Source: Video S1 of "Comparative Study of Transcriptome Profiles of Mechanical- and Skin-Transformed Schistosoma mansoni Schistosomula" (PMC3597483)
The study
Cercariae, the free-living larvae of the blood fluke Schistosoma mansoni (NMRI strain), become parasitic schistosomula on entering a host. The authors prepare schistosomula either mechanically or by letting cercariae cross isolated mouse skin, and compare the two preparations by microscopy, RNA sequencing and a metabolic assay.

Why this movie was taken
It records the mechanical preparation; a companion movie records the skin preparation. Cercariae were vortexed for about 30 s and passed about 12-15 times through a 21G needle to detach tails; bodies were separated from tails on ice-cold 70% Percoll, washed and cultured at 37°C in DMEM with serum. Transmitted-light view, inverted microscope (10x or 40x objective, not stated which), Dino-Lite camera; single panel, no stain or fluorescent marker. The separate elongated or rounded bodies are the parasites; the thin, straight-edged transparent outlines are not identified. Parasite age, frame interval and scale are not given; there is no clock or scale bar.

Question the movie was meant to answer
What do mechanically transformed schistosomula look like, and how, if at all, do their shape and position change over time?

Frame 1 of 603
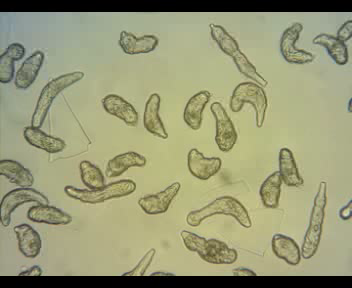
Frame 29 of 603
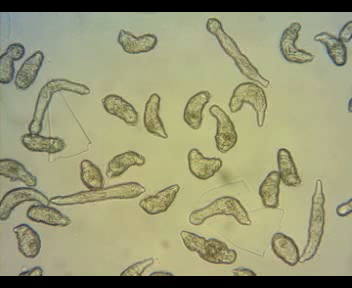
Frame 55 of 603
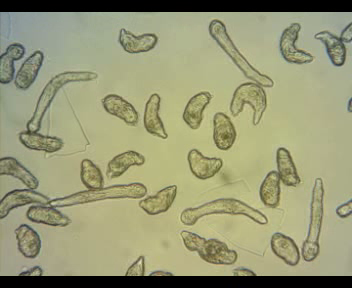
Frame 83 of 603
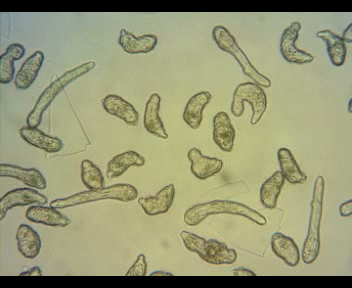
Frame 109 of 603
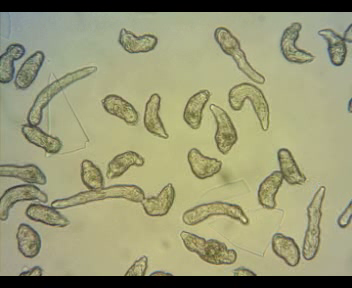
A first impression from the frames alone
Each clearly bending larva keeps the same concave side throughout the movie. Seen: the U never opens past straight or flips. The slender larva bows with its concavity toward its oval neighbour each time (35, 169, 396, 448). The dark central larva's neck curls to the same side (121-155, 276, 534-603). The upper-right rod bends to the same side when hooked (189-351) and when unbending (362-377). The arched and upper-left larvae also keep their side. The lower-left rod is a partial exception: concave one way at 1 and 499-568, slightly the other way near 104-109. The notes explain single bends by one-sided longitudinal contraction, but not why the side stays fixed. Inference: the larvae may lie on their flanks and flex mainly ventrally. Alternatives are a fixed left-right bias, shear damage to one side, or contact with the dish preventing roll. A flexion bias could matter for burrowing, and it would help explain stroking without travel.

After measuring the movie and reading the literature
Parasite larvae mostly re-bend to the same side
Six of seven named blood-fluke larvae in this clip kept mainly one side concave, but three of them never straightened, so only two give clean repeats of bending to the same side, and the cause was not tested.

The cause of the bending side could not be tested here: nothing is stained, no larva was freed to roll, and contact with neighbours was judged only by eye. What can be tested is whether the side stays the same.

Of the seven larvae named by the first reader, six keep mainly one concave side and one, the lower-left rod, changes it. That says less than it seems to. Three of the six (arched, upper-left and U larvae) never straighten, so each is one posture counted many times; the apparent U reversals are tracing errors. The informative larvae straighten and bend again. The slender larva shows seven threshold episodes, all to one side, although some are small and a tracking fault makes five or six the safer count. The upper-right rod shows four, all to one side. The dark larva shows nine of eleven, the two others being ambiguous. The lower-left rod's strong bends wrap round an oval neighbour, and its weak bows go the other way.

In the companion movie of skin-transformed larvae, five of seven larvae with usable episodes are one-sided, two are not, and one free larva clearly bends both ways, partly as an S-shape. So the tendency is not peculiar to the mechanical preparation, needle damage is not needed to explain it, and it is not a rule.

The first reader suggested that larvae lie on their flanks and flex toward the belly. One larva bears on this. The slender larva contains a small ring, nearly face-on, at 55-62% of its length. If it is the ventral sucker, ventral flexion seen from the flank should put it on the concave edge. In 12 of 12 hand-marked frames it lies near the middle, slightly toward the convex edge. The shift is only one or two pixels and the marking was not blind; an automatic detector failed. The idea is weakened for this larva and untested for the others.

My explanation, inferred, is ordinary persistence: larvae that do not roll keep a resting curvature, sometimes reinforced by a neighbour. Contact alone does not explain the upper-right rod, which hooks with nothing visibly touching it.

The source paper, in the passages and the two figures I read, reports no bend side; Figure 2 shows many crescents as stills. The nearest work opened, a somule motion screen, measures shape change over time; what remains new is only the persistence of a side within a few individuals. That is a modest observation, scored low.

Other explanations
1) Flank-lying with ventral flexion (about 20% as the general cause). For: would give a constant side; a ventrally curved trunk is mentioned for other trematodes (PMC4571110). Against, in one larva: a ring resembling a ventral sucker (identity inferred) appears nearly face-on and is displaced 6-23% of the width toward the CONVEX side in 12 of 12 frames; ventral flexion in flank view predicts the concave edge. Caveat: the offset is only about 0.5-2 pixels, and the marks were by hand and not blind.
2) Fixed left-right bias (about 10%). For: slender larva one-sided with an apparently en-face ring. Against: S10 bends both ways; very few larvae.
3) One-sided shear damage (about 5%). Against: one-sidedness also in skin-transformed larvae.
4) Measurement artefact (about 10% as a large contributor). Sign flips in U and S11 are tracing errors; merges and a truncated mask affect episode counts; but the persistence is visible in raw crops.

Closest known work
Nearest: PMC7752906 (opened at keyword passages), time-lapse of S. mansoni somules with 15 shape and other features in static, rate and frequency modes, little translation in wells. Same: shape change without travel. Left as new: only the persistence of the concave side within individual larvae; no signed bend side in the passages returned.
PMC3409125 (opened at keyword passages): image-based motility and morphology of schistosomula; no signed curvature in the passages returned.
PMC4571110 (opened at keyword passages): dorsal and ventral muscle differences and a ventrally curved trunk; fixed cercariae and metacercariae of other trematode species, no behaviour.
PMC3597483 (source; keyword passages and Figs 1-2): crescents in stills only.

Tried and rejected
Segmentation in a check was too loose (replaced). Tracker in a check leaked between touching larvae (replaced); the new one still truncates the slender larva at frame 49. Automatic ring detection locked on to other texture, and its offsets toward the concave side in bent frames were discarded because the marks visibly missed the ring; 12 frames were marked by hand instead. Sign flips of U at 61-63 and S11 rejected from raw frames. S10's +45 deg at 17-33 rejected (contracted, nearly straight). Not done: other episode thresholds, gap-to-neighbour against bend angle, blind ring marking. Literature searches returned no paper on bend side in schistosomula.

